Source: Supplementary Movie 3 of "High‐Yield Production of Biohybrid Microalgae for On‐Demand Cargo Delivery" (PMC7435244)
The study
The authors mix the single-celled, biflagellated green alga Chlamydomonas reinhardtii (wild type CC-125 mt+, about 10 µm across) with the positively charged polymer chitosan and chitosan-coated iron oxide nanoparticles, intended to coat the negatively charged cell wall. They test coating, motility, response to light and drug delivery.

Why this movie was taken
It is one of a set of recordings of bare and coated algae in TAP medium; this one views the treated algae through the chitosan label. Cells were incubated for 5 min in the chitosan-nanoparticle mixture, centrifuged and resuspended in fresh medium. Green is fluorescein-tagged chitosan. The nanoparticles carry a red tag, which is not shown here. Single panel, one fluorescence channel, opening with a title card. Labelled "Real time"; no clock is printed and the frame interval is not given. Scale bar 100 µm. Motility videos in this study were recorded in shallow microfluidic channels (350 µm high) treated to reduce cell sticking.

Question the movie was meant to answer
Where is the chitosan signal on the treated algae, how does it vary between cells, and how, if at all, do these cells move?

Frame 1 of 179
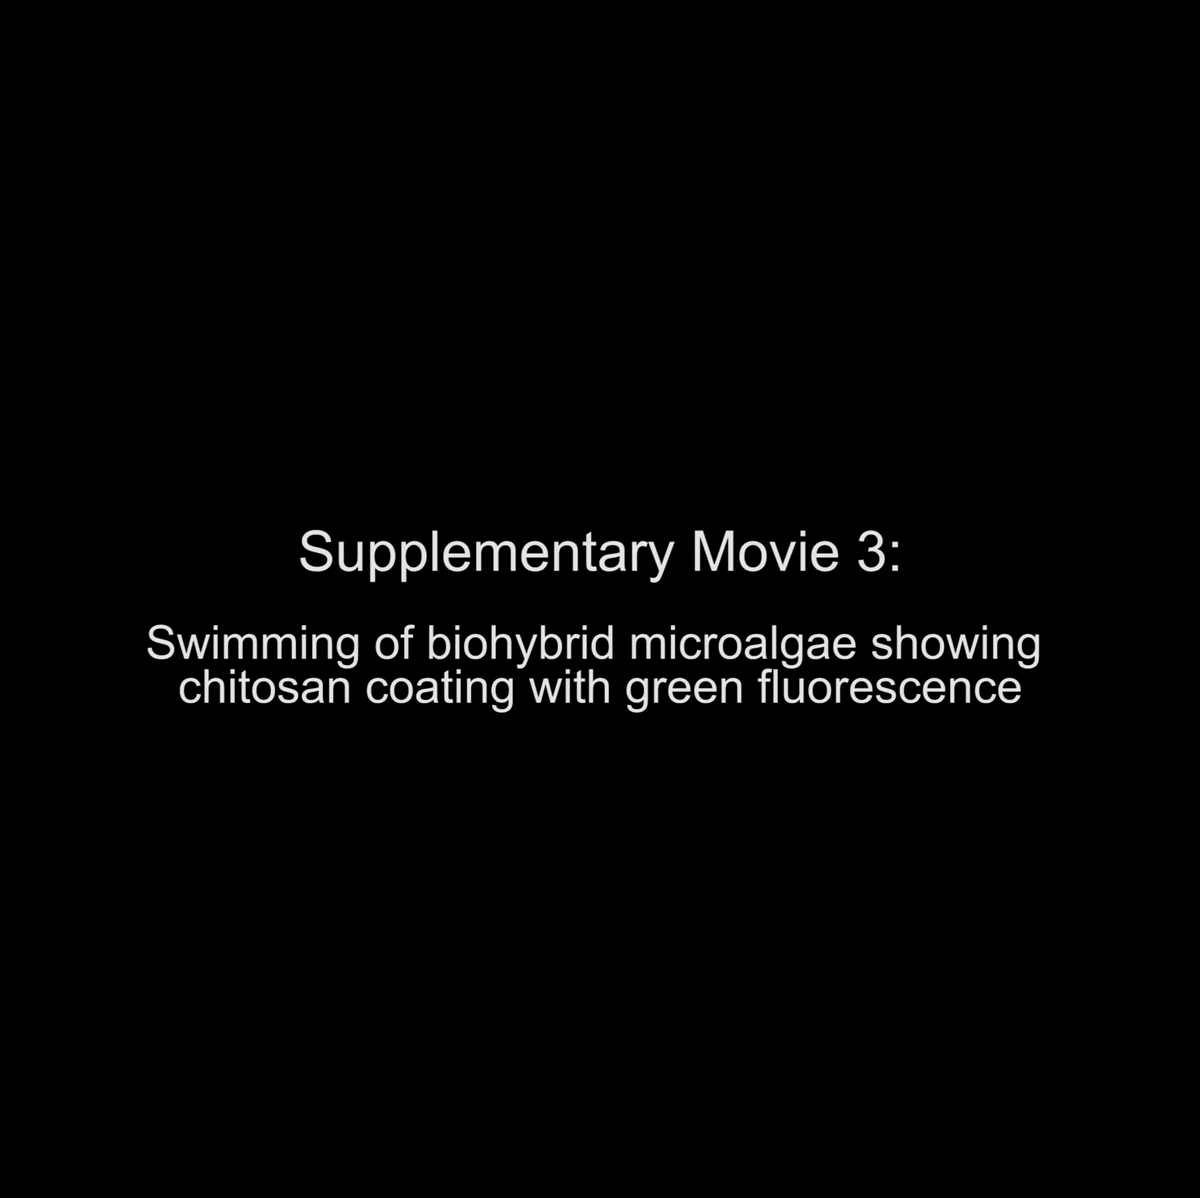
Chlamydomonas reinhardtii is a single cell about 10 µm across that pulls itself through water with two anterior flagella. In untreated cells these beat in a breaststroke at roughly 50 Hz, driven by dynein motors sliding the axonemal microtubules, and carry the cell at around 100 µm/s along a helical path as its body rotates. Photosynthesis in a cup-shaped chloroplast, together with acetate from TAP medium, supplies the ATP. A wall of hydroxyproline-rich glycoproteins encloses the body, while the flagella emerge through it, covered only by membrane and its glycoproteins.

The wall's net negative charge should attract chitosan, whose protonated amines are positive, so five minutes of mixing could be enough for electrostatic binding without any uptake by the cell. The experiment asks whether the polymer spreads over each wall, how much each cell carries, and whether the flagella still beat effectively. Bound polymer could add drag, glue cells together or foul the flagella. Fluorescein reports chitosan only, so poorly coated cells may go unseen and nanoparticle load cannot be read.

No cell is visible yet: this is the title card, and its words "swimming" and "coating" are the authors' description, still to be tested against the cells.

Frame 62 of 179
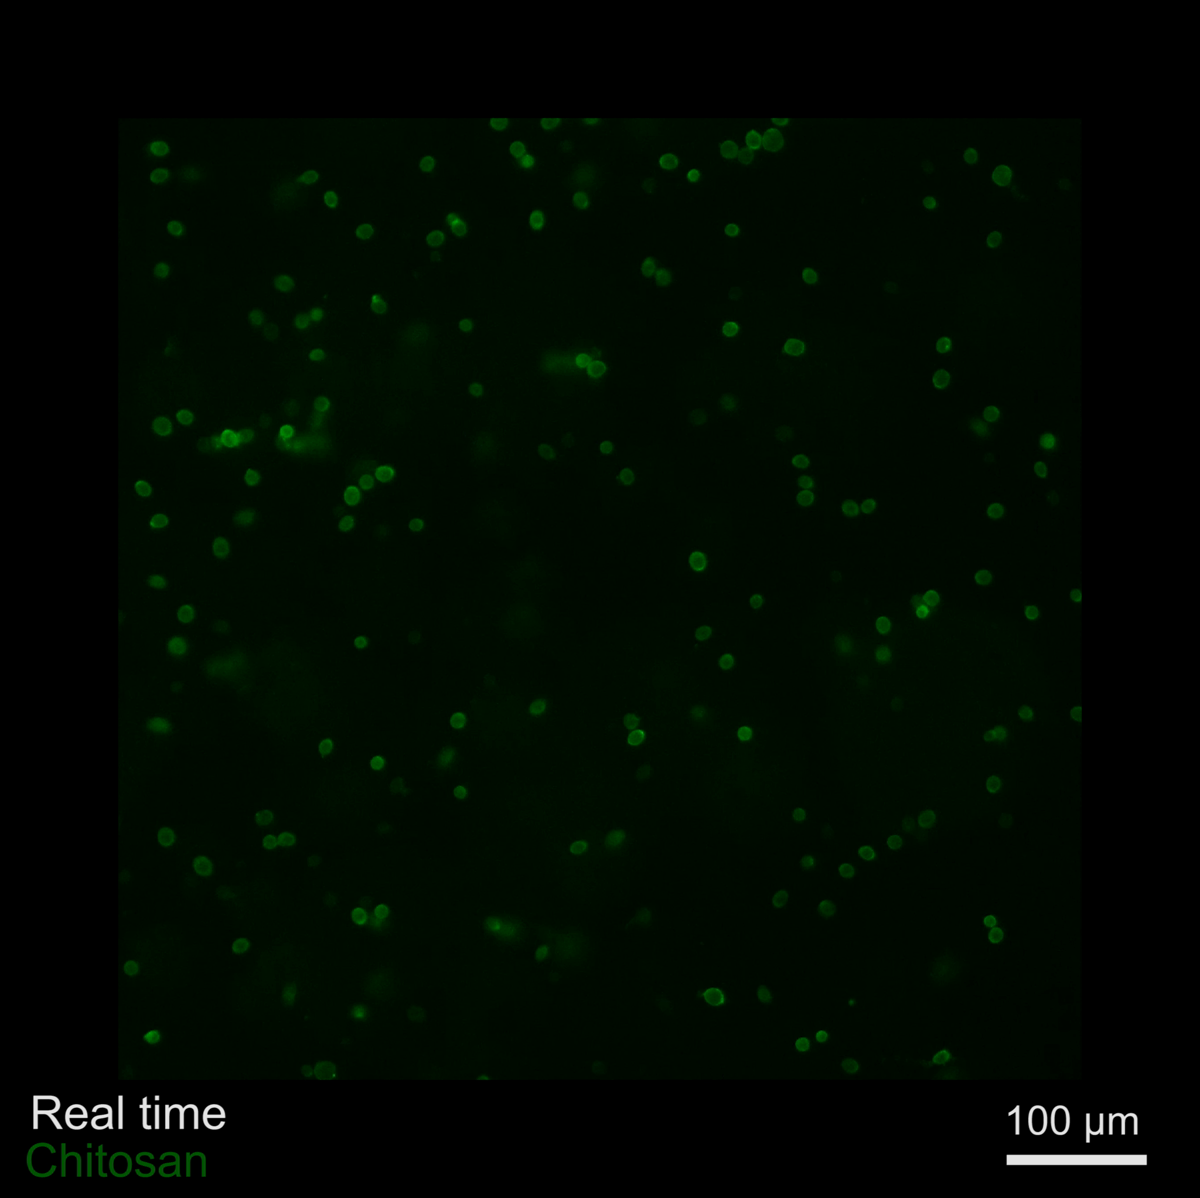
Chitosan sits on the surface of these algae: many in-focus cells, roughly 10-15 µm across, show a rim brighter than their centre, as expected if the polycation binds the anionic glycoprotein wall. The dimmer centre is probably wall above and below the focal plane, so it need not mean uptake. The dark medium suggests that washing removed most unbound polymer.

Loading is uneven. Some cells have strong rims and others are faint, and a few carry a brighter arc or spot, perhaps where chitosan bound as aggregates. Two brightly labelled cells, at the upper and lower right, also trail a faint labelled strand, about 15 µm and 30 µm long. The longer, beaded one exceeds a flagellum's usual 10-12 µm, so it is probably polymer or shed wall material; the shorter could be either. Cell size, wall age and local mixing could all contribute to the variation, though the dimmest blurred cells are simply out of focus. Several cells touch in pairs or small groups; chitosan bridging, undispersed daughters or chance overlap would look alike here.

Beating flagella are not resolved, so their coating is unknown. A few elongated smears could be cells swimming during the exposure or defocused ones, but this first view of the cells cannot establish motility.

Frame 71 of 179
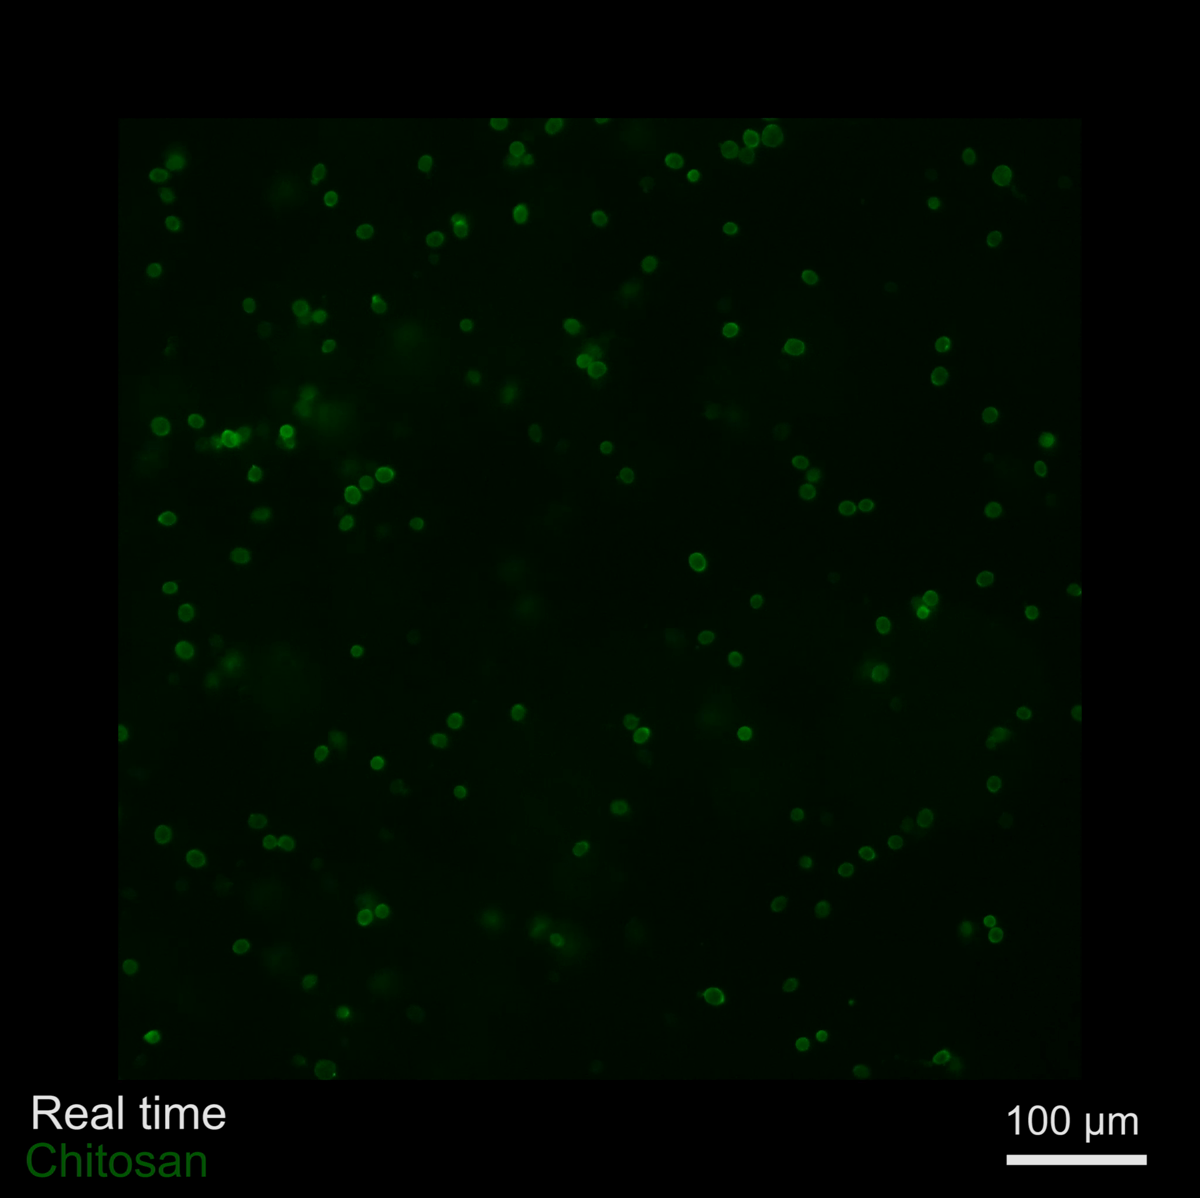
Some coated algae are now clearly swimming. Rimmed cells move in different directions over roughly 10-30 µm, while many neighbours, including brightly rimmed ones, stay almost fixed. Shared flow or stage drift would carry them together, so the movers are probably driven by their own flagella, although the beat is unresolved. Chitosan stays on the moving cells, and with bright cells in both groups, loading alone does not obviously decide who moves. The still cells may adhere to the surface by their flagella, or have shed or stopped them after handling; the label cannot say which.

Swimming is also three-dimensional: one cell at the left edge blurs as it leaves the focal plane, while another sharpens beside a stationary pair, emerging from what had been an elongated smear. Another pair has come apart, which weakens bridging as the explanation for that contact. Other pairs remain together and could still be attached. Without a frame interval, speed cannot be measured, so slowing by the coating remains untested.

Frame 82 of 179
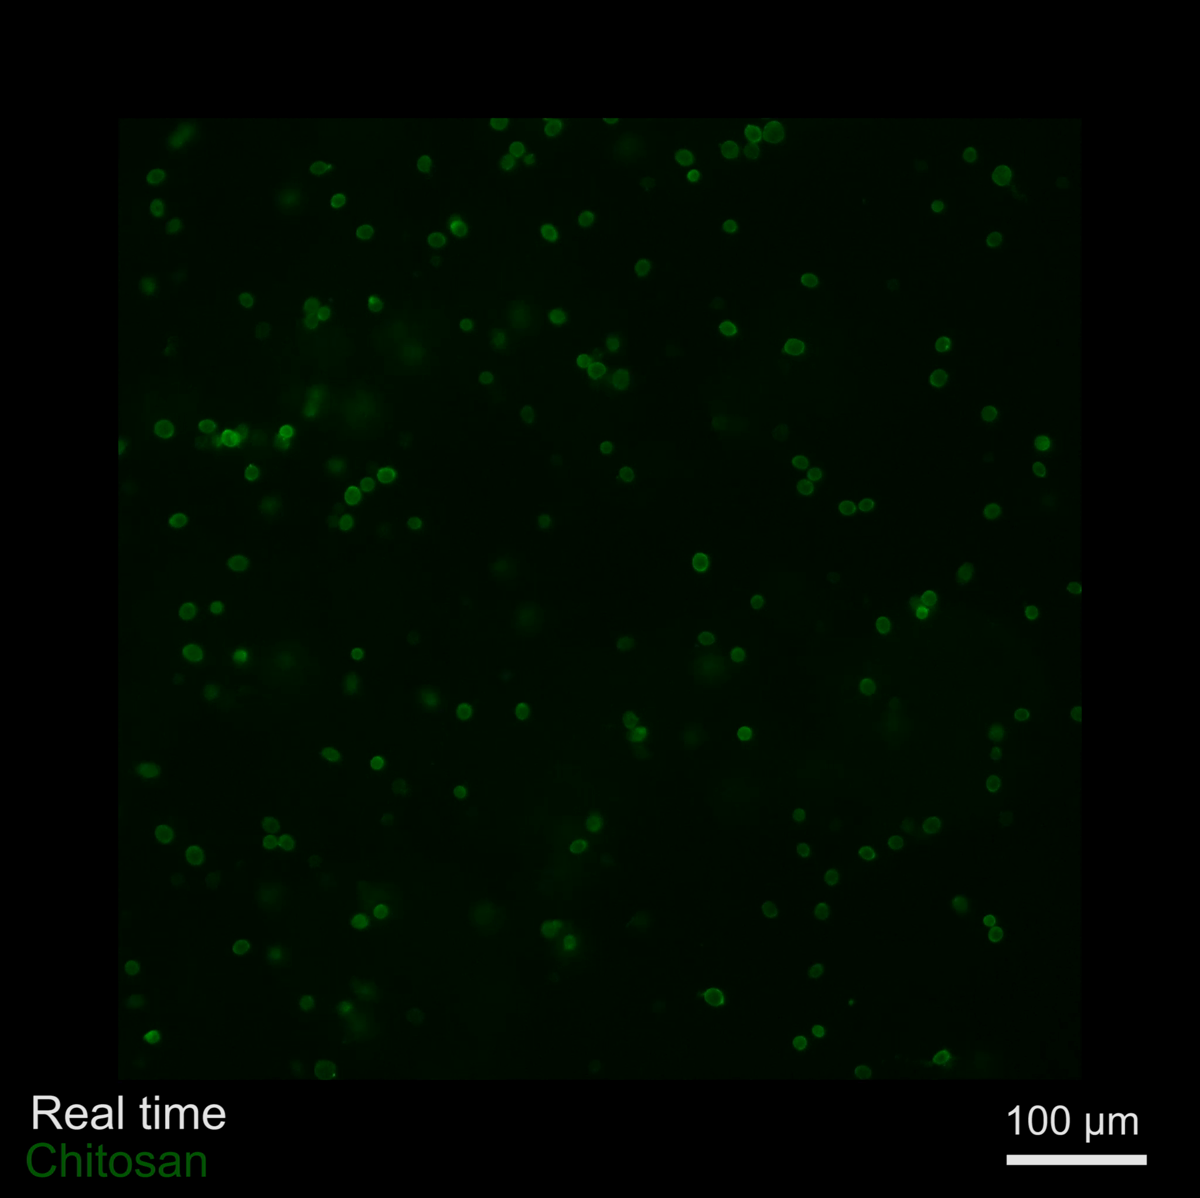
Coated algae keep swimming, now up to about 35-45 µm over this interval. The clearest mover, low on the left side, slips alongside a rimmed neighbour and comes out on its far side, separate again. Its brief contact did not glue the cells, or else they passed at different depths. A loose pair below centre also separates as one member blurs and moves off. Bridging between walls therefore looks weak or uncommon, though several tight pairs and a row of three hold their places and may be attached.

Headings remain unrelated among neighbours, which supports flagellar propulsion over shared flow. Cells also enter and leave focus, so a blurred cell that becomes compact and bright has probably swum into the plane rather than gained chitosan. Some bright cells with localized spots barely move, and one near the top turns almost in place, perhaps tethered with flagella still beating. Chitosan rims persist on in-focus movers, so swimming has not visibly stripped the coating over this short interval.

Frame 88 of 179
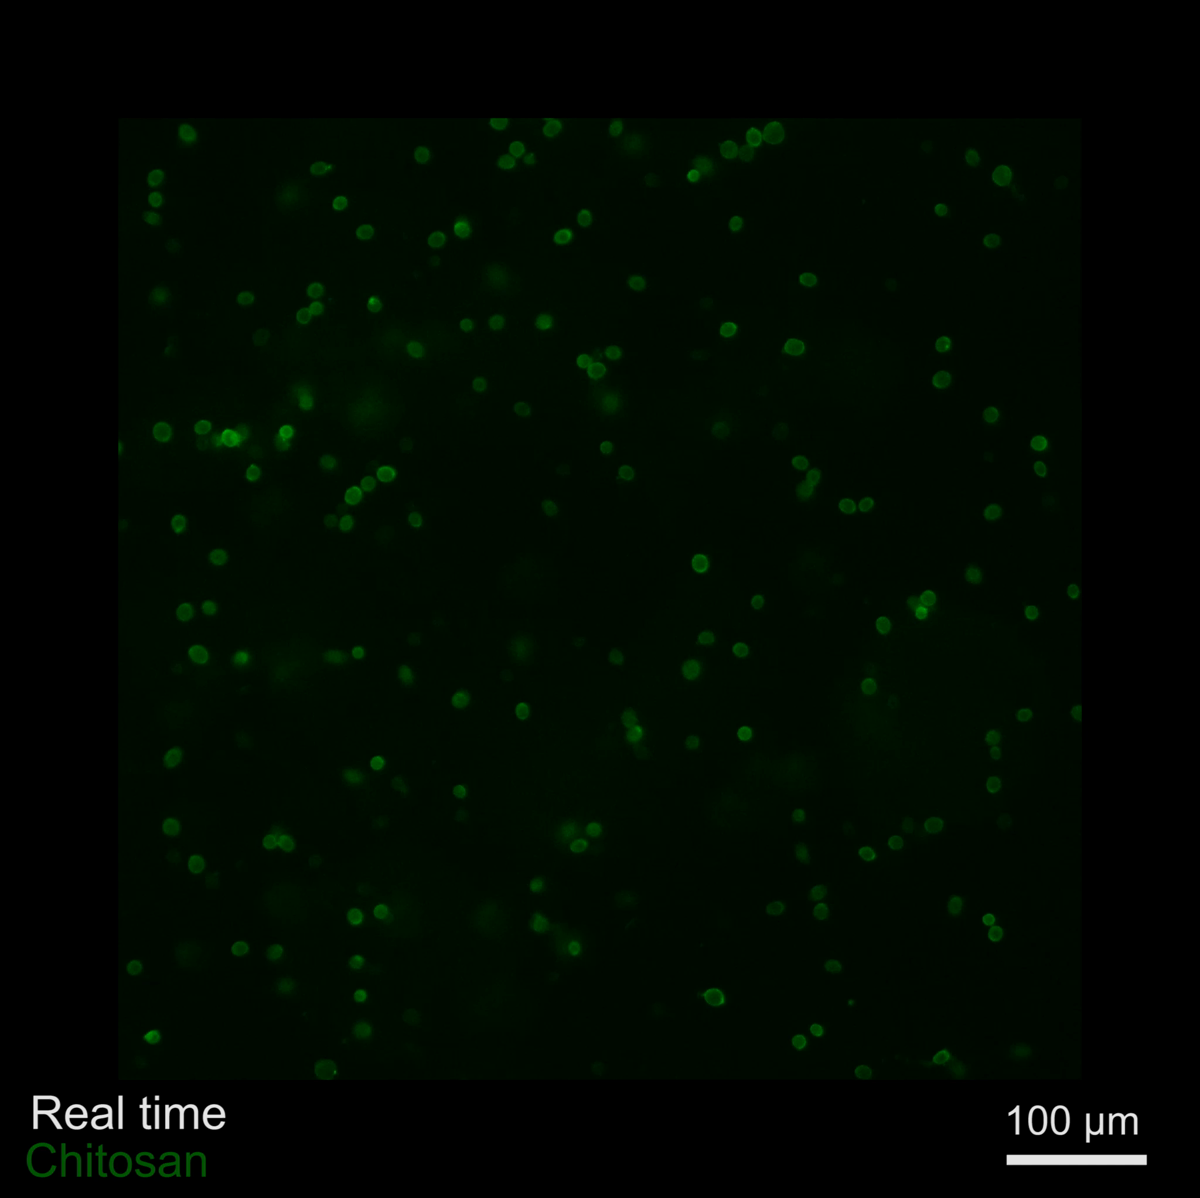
Coated algae keep swimming at a similar pace per frame: the clearest movers cover about 20-25 µm here, with no sign that they are slowing or stopping. Flagellar drive, rather than drift, still fits best, because nearby cells take unrelated courses. On the left side, one blurred cell closes in on a still, rimmed neighbour, passes beside it and leaves on a different heading. It may have been deflected, or may have crossed at another depth while following a helical path.

Two groups of three also loosen. In one, near the top left, a rimmed cell moves about 10 µm from its partners; in another, above centre, a member leaves the focal plane. Chitosan was therefore not holding these cells together irreversibly. The diagonal row of three and the dense bright cluster stay put and could still be attached.

An oval cell near the left edge turns its long axis by roughly a quarter turn with almost no travel. Beating flagella held at the surface could pivot it this way, though they remain unseen.

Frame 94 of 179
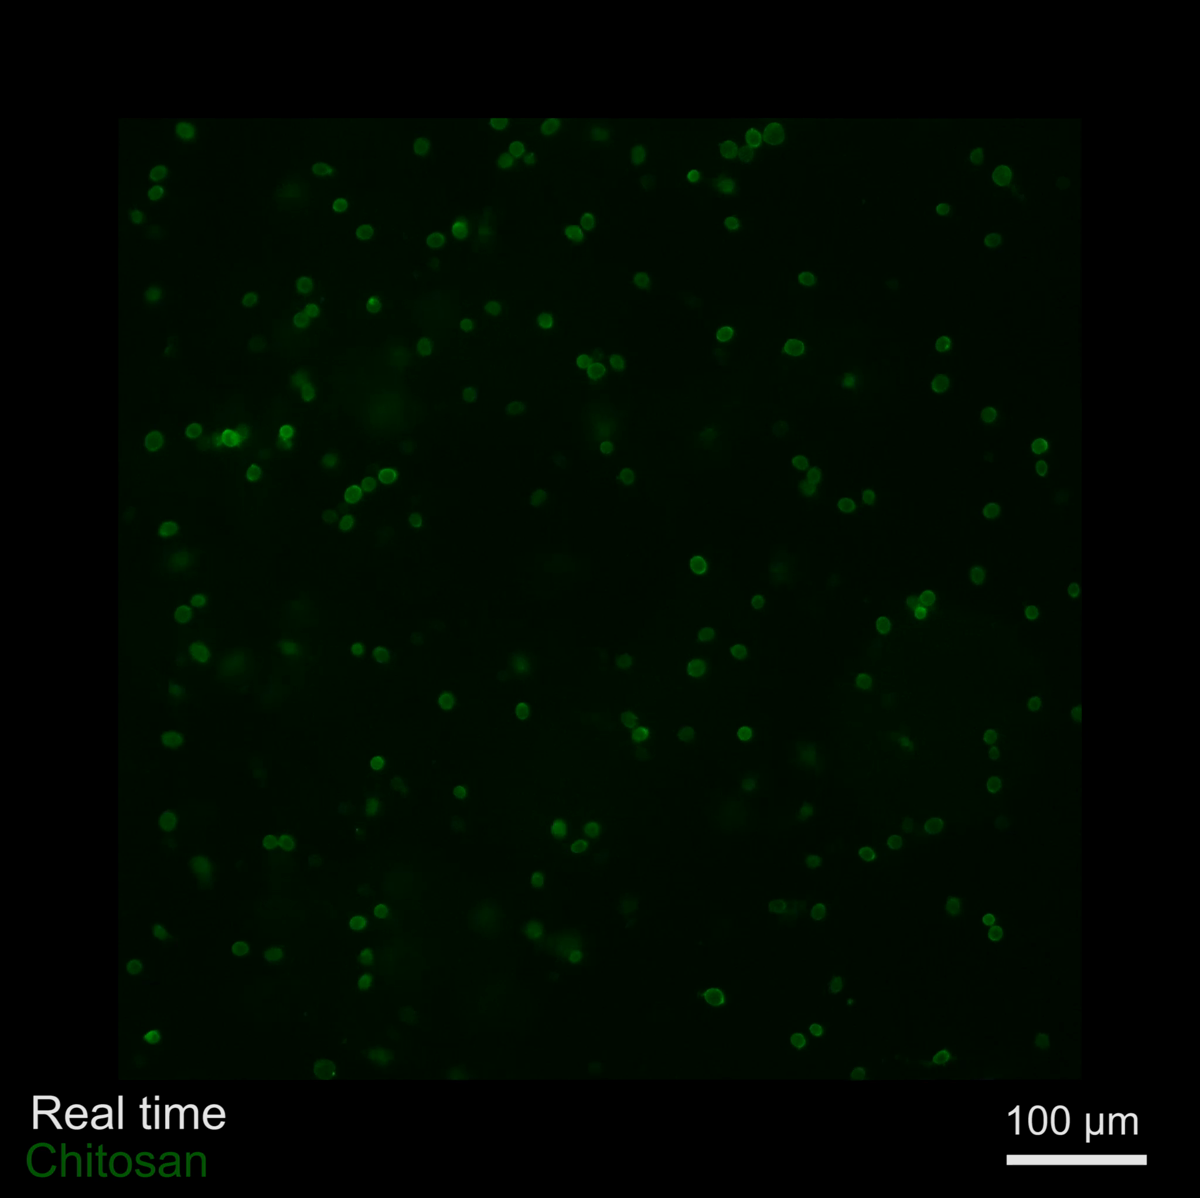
Coated algae keep swimming without visible slowing or loss of chitosan; the clearest movers cover about 20-30 µm. Their paths still carry them through the depth of the channel. Near the left edge, a rimmed cell travels toward the edge and progressively blurs as it leaves the focal plane. Lower down, another swims about 23 µm and sharpens beside a rimmed neighbour, its chitosan outline now visible. These signal changes therefore reflect depth rather than chitosan being lost or gained.

Three cells near the left edge shift roughly 7-9 µm in similar directions while the dense bright cluster beside them stays fixed. Weak local flow past attached cells could do this, so fixed neighbours alone do not rule flow out. Other nearby cells head differently, however, so flagellar propulsion remains the better explanation for most movement.

The diagonal row of three holds again, consistent with attachment to each other or to the surface. Two cells near the top draw close, but whether they bind cannot yet be judged.

